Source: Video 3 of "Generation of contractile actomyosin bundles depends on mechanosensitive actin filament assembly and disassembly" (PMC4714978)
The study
The authors use live imaging, drugs, protein depletion, laser ablation and traction force measurements in human osteosarcoma (U2OS) cells to ask how contractile actin-myosin bundles are made. They distinguish three kinds of bundle: dorsal stress fibers (attached to a focal adhesion at their distal end), transverse arcs (curved bundles parallel to the leading edge) and ventral stress fibers (attached to focal adhesions at both ends).

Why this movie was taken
It is the control for a companion movie of cells expressing a dominant-inactive Rif GTPase. This cell expresses GFP-actin only, transfected 24 h before imaging, and was re-plated on fibronectin-coated glass. There is a single panel with one channel, GFP-actin, shown here in cyan; brighter means more actin. One frame every 15 s, 293 frames, about 73.3 min in total; display rate 15 frames/s. No clock or scale bar is visible in the two frames checked, and the text does not say which of two live-imaging microscopes was used.

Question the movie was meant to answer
In a cell without the Rif mutant, how do the actin bundles change over about an hour in length, thickness, position and connections to one another?

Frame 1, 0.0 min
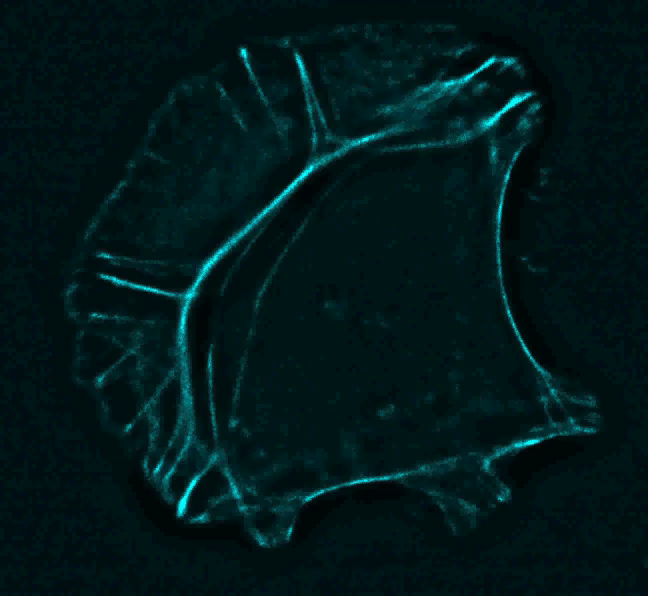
This U2OS cell is a contractile actin network anchored to fibronectin, and GFP-actin reports only its actin; myosin II and the focal adhesions are unlabelled and must be inferred. From other work, dorsal stress fibers elongate by actin polymerization at their distal adhesions and contain little myosin, so they contract little themselves. Transverse arcs form from lamellar actin and myosin, flow toward the cell center, and pull on the dorsal fibers joined to them. Arcs can fuse and thicken, and together with dorsal fibers they can become ventral fibers anchored at both ends. With no Rif mutant here, the movie shows how this remodeling runs in a control cell.

The cell is already polarized, with a broad convex front and two concave edges lined by bundles that bow inward between anchored corners, as expected of cables under tension. A dominant thick arc runs parallel to the front, and radial dorsal fibers, brightest near their outer tips, join it. The arc bends toward the front where some of them attach, suggesting that they resist its inward pull. Thinner bundles lie behind it, probably older or separate arcs. Toward one flank, the arc approaches thick bundles ending at the cell corner, so it may already be partly anchored there.

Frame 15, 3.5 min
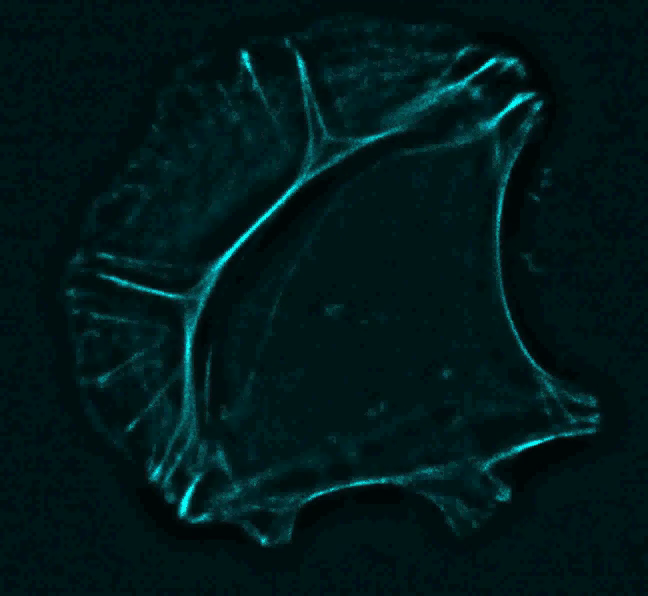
The dominant arc is still contracting inward against dorsal fibers that hold it to the front. The fibers' bright outer tips stay in place, as expected if they mark adhesions, while the arc creeps toward the cell center. At the front junction, a small triangle of actin already present at the start widens, and the flank junction begins to loosen, probably because the arc's strands are drawn inward while the dorsal attachments hold some of them back. Between the junctions, the arc becomes narrower and brighter, consistent with rising tension and tighter bundling, though GFP-actin cannot measure force.

Behind the arc, the innermost thin bundle drifts farther inward as it dims, so it is not feeding the main arc; it is probably disassembling, or rising out of focus. The shorter bundle nearer the flank persists but loses its continuation: near the flank corner, the thin strand that ran from it to a small protrusion on the trailing side parts at both ends at about 1 min and shrinks to a stub, suggesting release or severing followed by disassembly.

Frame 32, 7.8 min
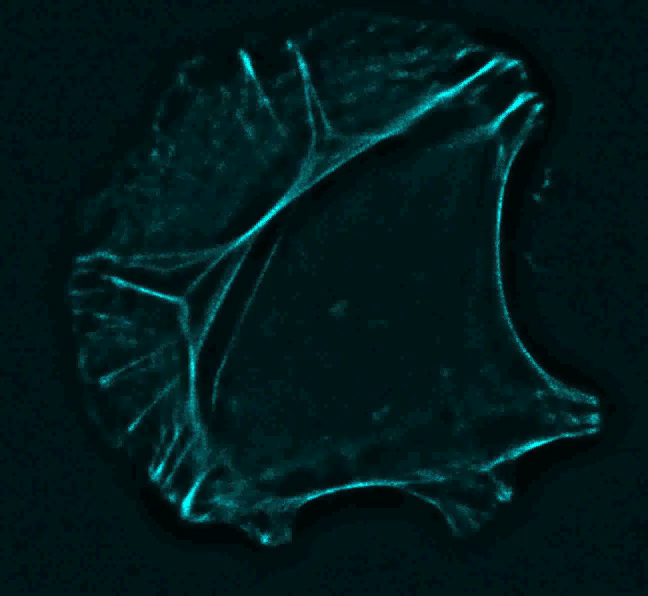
The arc is splitting into separate strands where dorsal fibers hold it, so contraction is rearranging the network rather than drawing the whole arc inward. At the flank junction, the small web begins to open at about 5 min and becomes a clear triangle by 7.8 min: an outer strand stays kinked at the dorsal fiber's inner end, while an inner strand straightens into a direct chord. The strands were probably only loosely crosslinked, so myosin tension could unzip them. The neighboring dorsal bundles now join the arc through clearer, straight strands, suggesting that they take up part of the load.

A long thin bundle appears behind the arc between 5.5 and 6.3 min, in line with the short one already there. It probably peeled off the arc's inner side, although a shift into focus is possible; the older innermost bundle fades out separately. Toward the front-side corner, the arc becomes brighter and more compact, consistent with bundling along a line anchored at that corner.

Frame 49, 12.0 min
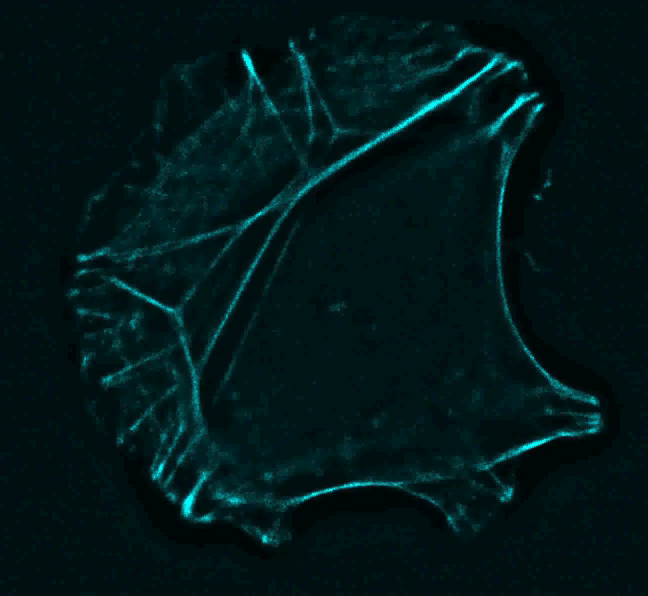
The arc is redistributing its load: some connections to dorsal fibers thin out while the strands between anchored regions merge and straighten. At the front, the web where a dorsal fiber curved into the arc collapses by about 10 min. The fiber's inner end is left as a spot with little visible actin reaching the arc, and the arc runs straighter and more compact to the front-side corner. The neighboring dorsal fiber extends inward and meets the arc by 12 min, probably through growth at its adhesion plus inward flow of its inner end.

At the flank, two strands running to the adhesion region merge, mostly by 9.3 min. The inner chord keeps unzipping, its junction sliding along the arc toward the front-side corner. The outer strand thins, and the kinked dorsal fiber swings away from it, as expected if that strand now pulls less.

The thin bundle behind the arc drifts inward and fades, favoring disassembly. The concave edges barely change, so remodeling is concentrated in the arc network.

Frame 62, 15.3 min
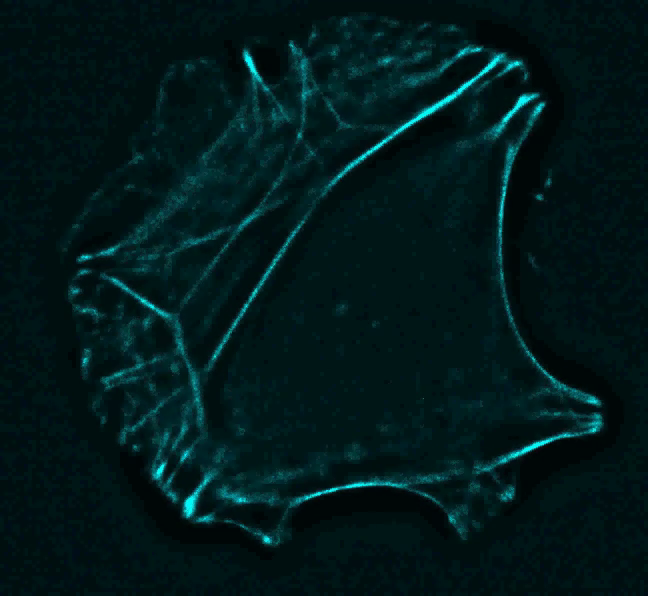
The unzipping now runs to completion, and the arc separates into an inner cable and an outer network still held by the dorsal fibers. Their shared stretch thins between 13.6 and 14.3 min and a gap opens by 14.8 min, leaving one smooth bundle from the front-side corner to the flank. This bundle shifts inward, probably because the outer attachments no longer restrain it.

The dorsal fiber that reached the arc by 12 min proves only briefly connected: its inner part fades. Its neighbor instead becomes continuous with the outer strand running to the kinked flank fiber, so these two dorsal fibers probably now pull on each other through that strand. The strand from the flank adhesion is left with a tapered, free-looking inner end.

The thin bundle behind the arc disappears as the inner cable approaches its position, so merging is possible besides disassembly. Meanwhile, faint parallel actin streaks strengthen in the lamella behind the front, possibly precursors of new arcs.

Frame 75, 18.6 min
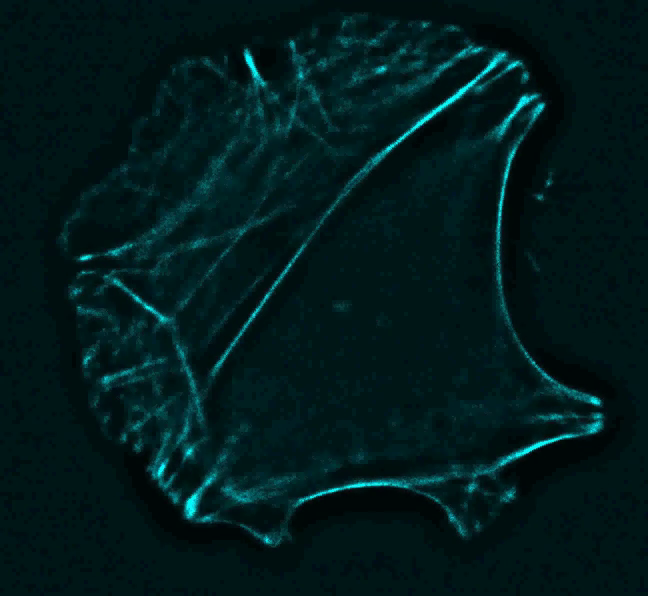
The outer network loses the link between front and flank: the strand that joined the front dorsal fiber to the kinked flank fiber by 15.3 min comes apart in two steps, so their coupling was brief. Its direct contact with the dorsal fiber fades by about 16 min, and a thin side spur that still catches it parts at about 17 min. The dorsal fiber's inner end then draws back slightly and swings toward the neighboring dorsal fiber, while the strand straightens and fades. Release or severing under tension followed by disassembly would fit; gradual thinning until the link failed is also possible. The kinked flank fiber shifts slightly outward and its inner leg dims, consistent with a weaker inward pull.

The inner cable drifts toward the cell center and its bend rounds into a smooth curve, probably because few attachments now hold it locally. A faint strand remains between it and the released dorsal fiber, but the connection to the cable is unclear.

A thin line sharpens alongside the cable, and streaks near the front-side corner brighten, perhaps actin bundling into new arcs. The front edge nearest the flank bulges outward, so protrusion continues as the old network is dismantled.

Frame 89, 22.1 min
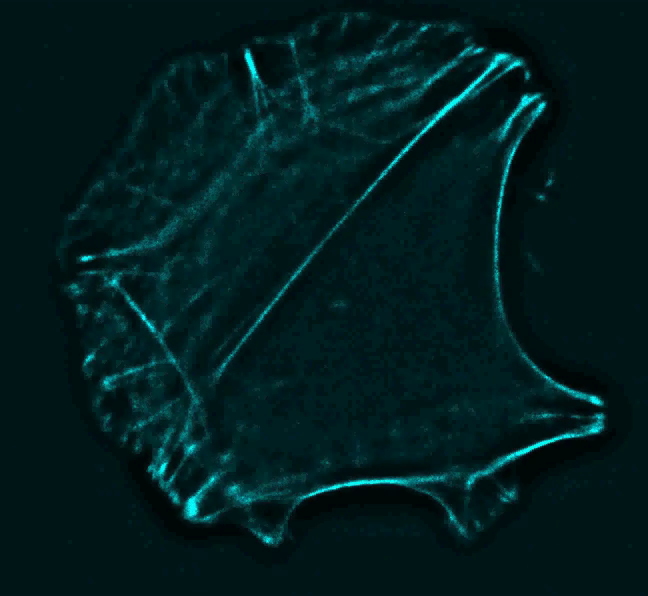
The inner cable is pulling itself taut as its last side attachments give way. Its remaining bow toward the front flattens, mostly after 20.3 min, into a nearly straight chord between the front-side corner and the flank, and its middle looks thinner. Anchorage at both ends would explain this, making it resemble a ventral fiber, but its flank adhesion cannot be confirmed.

The flank fiber now shows what had kept it kinked: as the strand pulling on its bend fades, the bend relaxes and the fiber straightens by about 21.6 min. The nearby free-ended strand shortens and disappears too, consistent with disassembly of unloaded actin.

A replacement network is forming farther forward. The front dorsal fibers gather actin at their inner ends, and diffuse lamellar streaks condense into a curved band running to the flank adhesion, probably a young arc. The neighboring dorsal fiber also regains a thin strand to the cable. The thin line beside the cable nears it and dims, so it was probably not a new arc, as I suggested.

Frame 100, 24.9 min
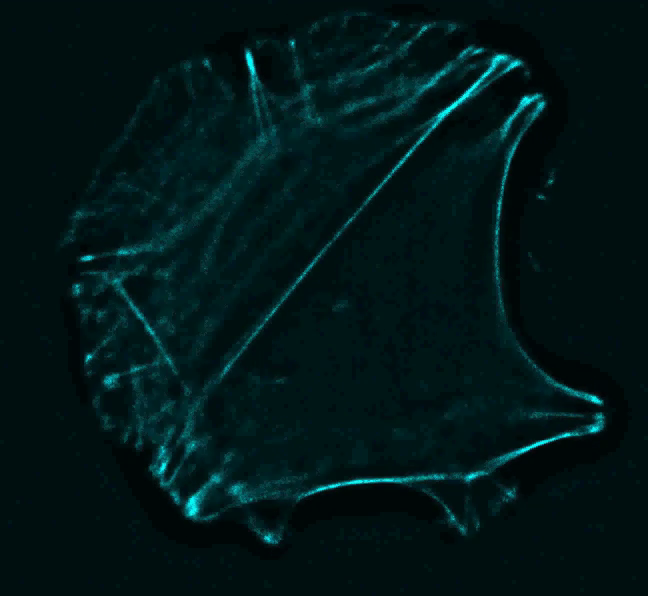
The inner cable now appears to be pulled into line between anchorages at both ends. Its last slight bend near the front-side corner straightens as the thin strand to the neighboring dorsal fiber fades by about 23.6 min, so that regained link was brief. At the flank, the cable's faint end becomes traceable into bundles running to the peripheral adhesion region, while the flank fiber loses the part that crossed there. This strengthens the resemblance to a ventral fiber, though without an adhesion marker its anchorage remains inferred.

The young arc creeps inward with the dorsal fiber's inner end, while that fiber's outer tip stays put and its strands lengthen. Growth at the adhesion plus arc pull would explain this. A second faint strand separates from the arc's inner side, and streaks converging on the front-side corner sharpen into bundles.

The trailing concave edge also simplifies: its branch to a small protrusion dims while the direct bundle straightens and brightens, probably a shift in load.

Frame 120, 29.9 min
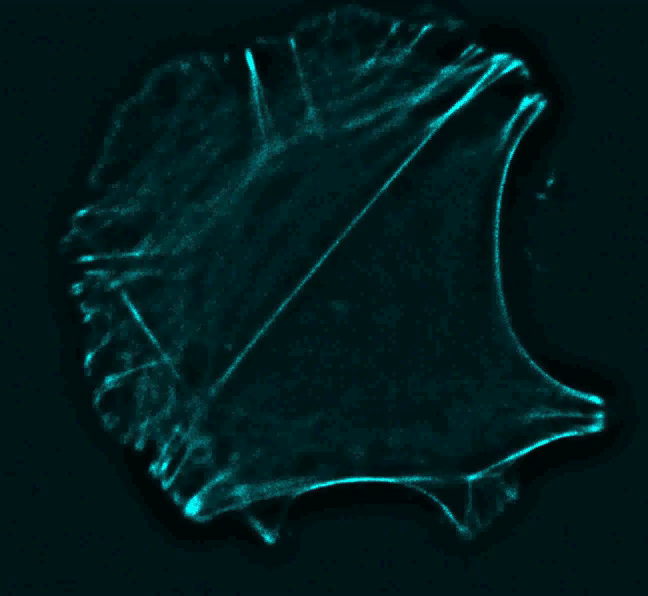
The new arc is forming link by link. By about 28 min a faint strand bridges the inner ends of the two front dorsal fibers, and by 29.9 min it nearly reaches the bundles converging on the front-side corner. These bundles are brighter and more compact, consistent with bundling or fusion as the arc recruits anchored actin. Toward the flank, however, the arc spreads into a dimmer band, and faint strands behind it drift toward the cell center, so not all of its actin is being gathered into one bundle. Straight bundles remain at the flank adhesion region and another sharpens nearby, probably an elongating dorsal fiber. The front edge nearest the flank meanwhile keeps advancing while fine lamellar streaks flow inward behind it, a likely supply for arcs.

The inner cable stays straight but thins, and its flank end loses the traceable link into peripheral bundles by about 28–29 min. This weakens my ventral-fiber reading, although its straightness implies that something still holds that end, perhaps out of focus. The side strand near the front-side corner narrows toward the cable and disappears, through zippering or disassembly.

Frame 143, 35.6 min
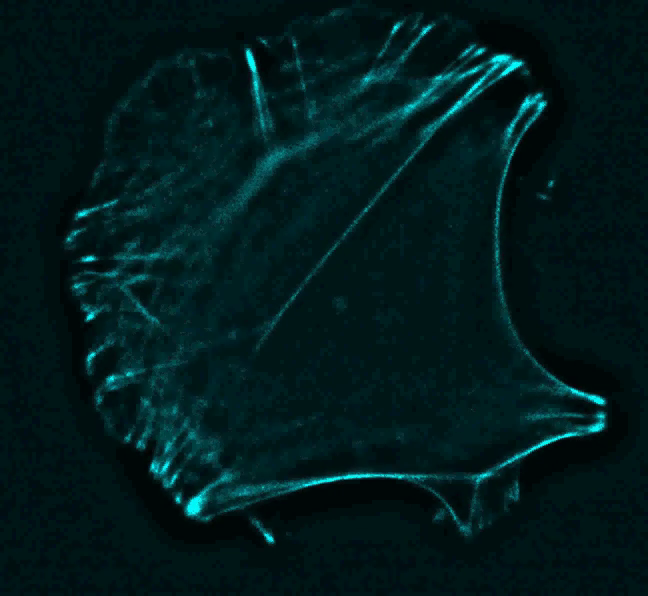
The new arc is consolidating into a continuous bundle while the old cable is being lost from its flank end. The faint link from the main front dorsal fiber to the front-corner bundles fills in by about 33.6 min, then straightens and brightens, consistent with recruited actin being compacted by myosin. The arc stays bent at the main dorsal fiber, so that fiber probably still resists its pull, although their junction is fainter by 35.6 min. The neighboring fiber's inner end fades away from the arc as the arc straightens past it. Toward the flank the arc also gets denser but still tapers into diffuse actin, while a flank dorsal fiber lengthens toward it.

The cable's visible flank end retreats over minutes and the cable dims. Severing under tension should recoil within seconds, so gradual disassembly or rising out of focus is likelier. From about 33 min, a faint strand leading from a flank radial fiber becomes traceable to the cable's side just ahead of its tip, where the cable bends slightly, so it is probably a side tether. The formerly kinked flank fiber shortens and fades.

At the trailing edge, the small lobe beside the flank corner collapses: its outline on the side away from the corner fades by about 34 min and the edge bundle is drawn inward, leaving a short actin rod outside it, probably a retraction remnant still stuck to the substrate.

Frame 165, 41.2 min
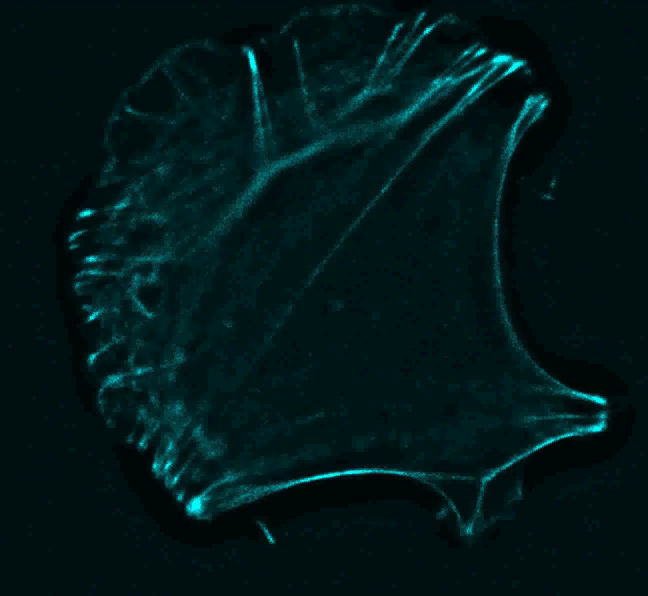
The new arc is now pulling as a cable between the front corner and the flank, while the main dorsal fiber holds it partway along. Toward the front corner the arc becomes narrower and more even, and it creeps inward. Its bend sharpens to an angle where strands of the dorsal fiber lengthen to meet it, restoring the junction that had looked fainter. The fiber's outer tip stays put, fitting growth at the adhesion. Toward the flank, a dorsal fiber meets the arc's diffuse end, a possible second anchor that is still weak.

The old cable keeps dimming. The strand from the flank fades out between about 38 and 39 min and the cable's bent end then straightens, as expected if that strand had pulled it sideways. A dim continuation becomes visible past the old tip toward the flank, so something may still hold the cable there. Nearby, a flank remnant shortens and bends beside a small actin-poor hole, suggesting little tension.

At the trailing edge, the direct bundle dims past the protrusion's branch, partly reversing the earlier shift, and the edge bundle nearer the flank corner draws farther inward.

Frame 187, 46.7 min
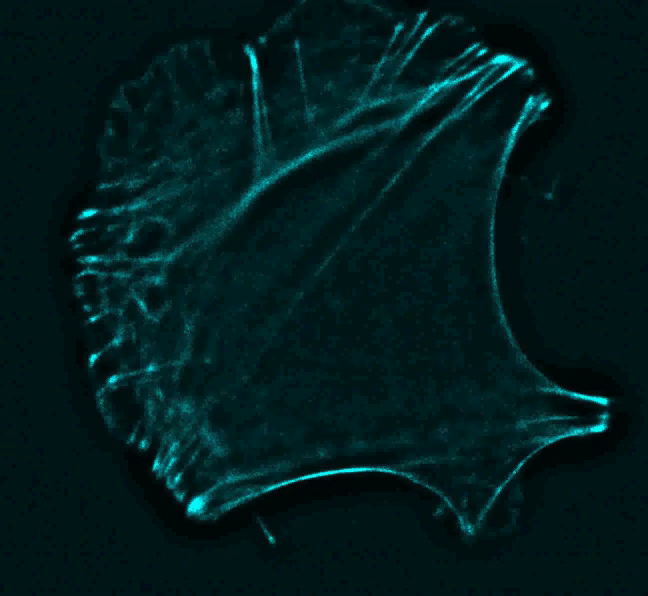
The new arc is becoming a load-bearing bundle connected at both ends. Its flank end, still diffuse at 42 min, gradually fills in and becomes continuous with a flank dorsal fiber by about 45–46 min, making that weak anchor a clear link. The angle at the main dorsal fiber opens into a gentler curve while a bend appears at the flank junction, probably because tension is now shared with the flank fiber. This resembles an early step toward a ventral fiber, but dorsal side links remain and adhesions are unlabelled.

Nearer the front corner, actin between the dorsal fibers condenses into a second curved strand outside the arc, so new bundles form as the old cable dims further.

At the trailing edge, the direct bundle loses its connection at the protrusion's branch point by about 44–45 min. The kink there relaxes and two smooth concave bundles meet at the protrusion tip, which probably now carries the load as an anchored corner.

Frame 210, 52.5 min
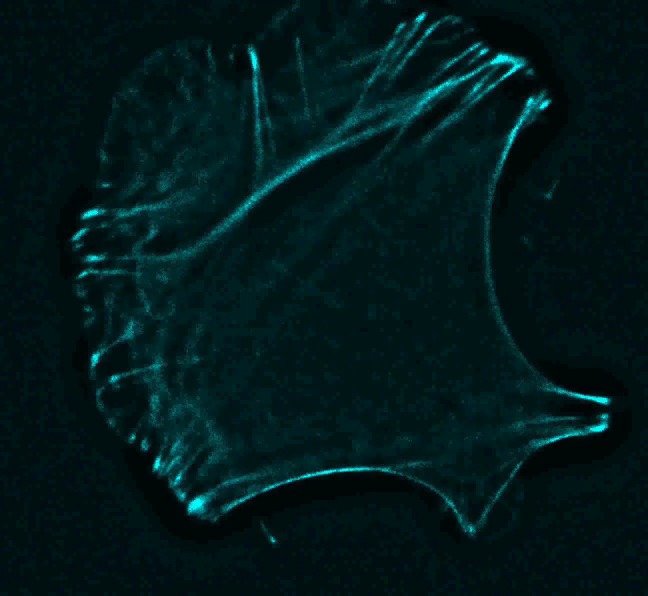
The new arc is compacting and tightening into one continuous bundle from the front corner to a flank dorsal fiber. Its loose, broad stretch beside the flank narrows and brightens gradually, consistent with myosin II drawing its filaments together. The bend at the main dorsal fiber flattens as the arc edges inward, while that fiber's inner end stays attached only by faint strands, so it probably resists less of the pull. The flank junction rounds into a smooth curve, as expected if load passes into the flank fiber. This strengthens the resemblance to an early ventral fiber, although side links persist.

Toward the front corner, the outer curved strand draws closer to the arc and joins it at a narrow Y, suggesting zippering that adds actin to the bundle.

Most of the old cable disappears between about 47 and 48.5 min, leaving a front-corner stub; rapid disassembly is possible, as is loss from focus. A separate faint band, lying between the arc and the cable's path, remains and drifts inward, probably loose actin left behind the arc. The slack flank remnant also breaks up. The concave edge facing away from the arc bows farther inward and the middle of its bundle dims by about a third while the adhesion-rich corners stay bright, so it is probably losing actin rather than bleaching.

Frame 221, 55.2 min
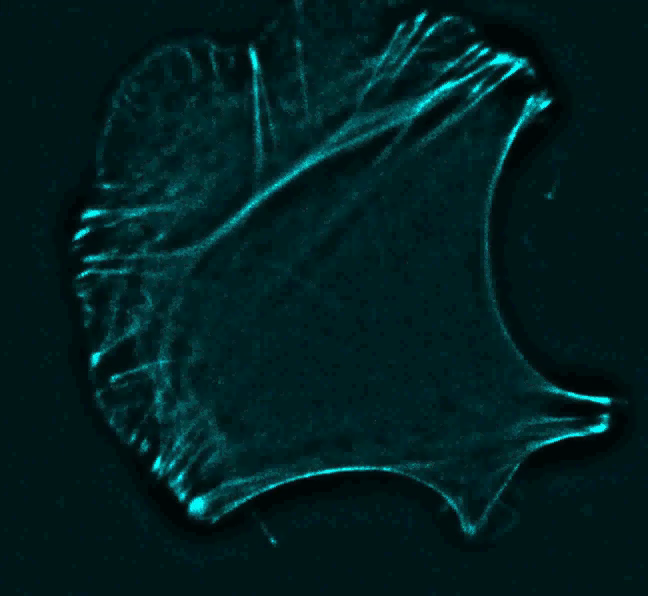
The arc is still tightening as a cable, but its flank anchorage is spreading over more than one path. Between the main dorsal fiber and the flank it becomes narrower and straighter, while the smooth curve at its flank end sharpens. There, a small web opens from about 53.5 min: one side continues into the flank dorsal fiber, and a fainter strand turns along the flank into loose actin parallel to that edge. That actin gathers into streaks, possibly a young flank arc joining the cable. If it carries tension, its pull could explain the sharper bend.

The main dorsal fiber's tip stays fixed while its link to the arc remains faint, and the arc's bend there flattens further, so it probably restrains the arc little. Toward the front corner, the outer strand still forks from the arc and the fork does not advance, so the zippering I suggested has stalled.

The faint band behind the arc keeps drifting inward and branches from the arc's front-corner end; it has not yet reached the line the old cable occupied, so it is a separate bundle rather than a remnant. The concave edges hold steady.

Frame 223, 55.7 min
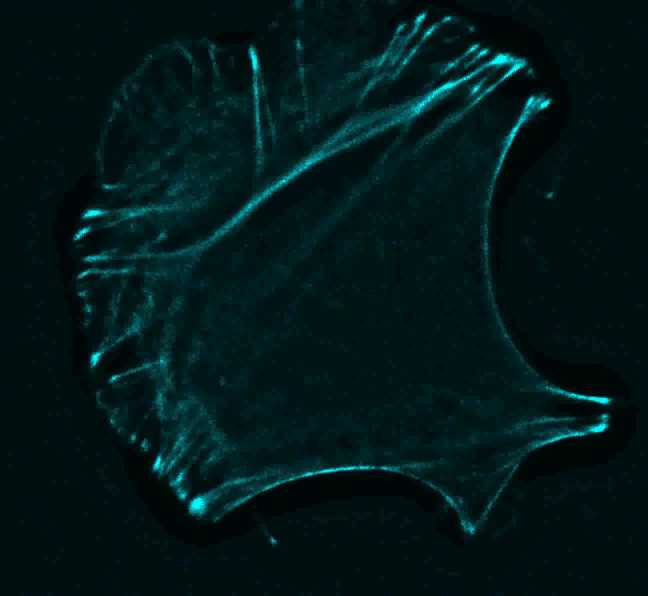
The network holds its layout over these 30 seconds, with no break, recoil or new junction that stands out from frame-to-frame flicker. The arc keeps its curve into the flank dorsal fiber, the fork toward the front corner does not advance, and the concave edges stay put. Such steadiness fits a cable whose contraction is nearly balanced by its anchors, with the remodeling seen earlier running over minutes through slow actin turnover and myosin-driven compaction, although neither force nor myosin is visible here.

The loose actin along the flank remains a patchy band that has not condensed into a cable. A short radial fiber meets it at its inner end, the arrangement expected where a dorsal fiber joins a forming arc, so the young flank arc I suggested remains plausible but unproven. The faint bundle behind the arc also persists.

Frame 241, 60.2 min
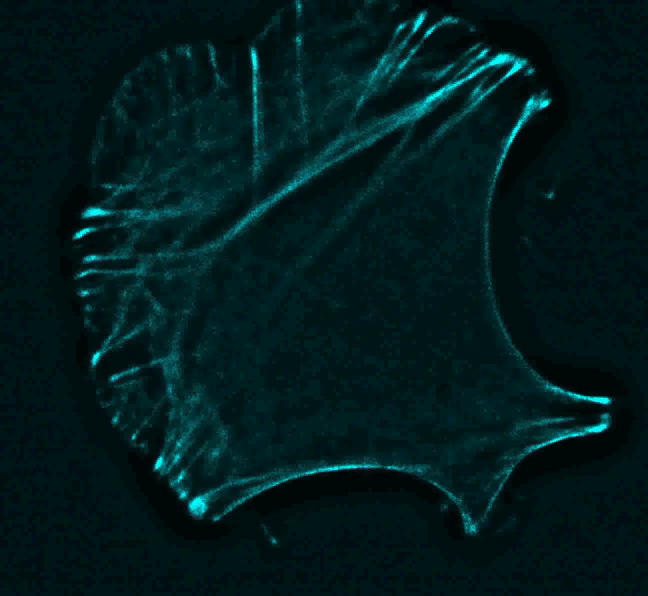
The arc's flank end is being drawn inward and splitting its load between two paths, while the loose flank actin condenses into the young arc I suspected. The junction creeps toward the cell center over minutes, stretching and dimming the link to the flank dorsal fiber. A second strand curves from the junction along the flank and becomes traceable, though still faint, into this band by about 60 min. Because nothing recoils, gradual recruitment and pull by unseen myosin fit better than rupture.

Along the flank, the patchy band narrows and brightens around the inner end of the short radial fiber. That end shifts slightly inward and the fiber lengthens while its outer tip stays fixed, consistent with growth at an adhesion under arc pull. Next to it, toward the front, strands link neighboring flank fibers into a small triangular web.

The outer strand's fork toward the front corner persists, so fusion there is still incomplete. Behind the arc, the faint inner bundle drifts inward and sharpens into a thin line. The front edge nearest the flank advances again while the trailing edge on both sides of the protrusion becomes slightly more concave, probably retracting under tension.

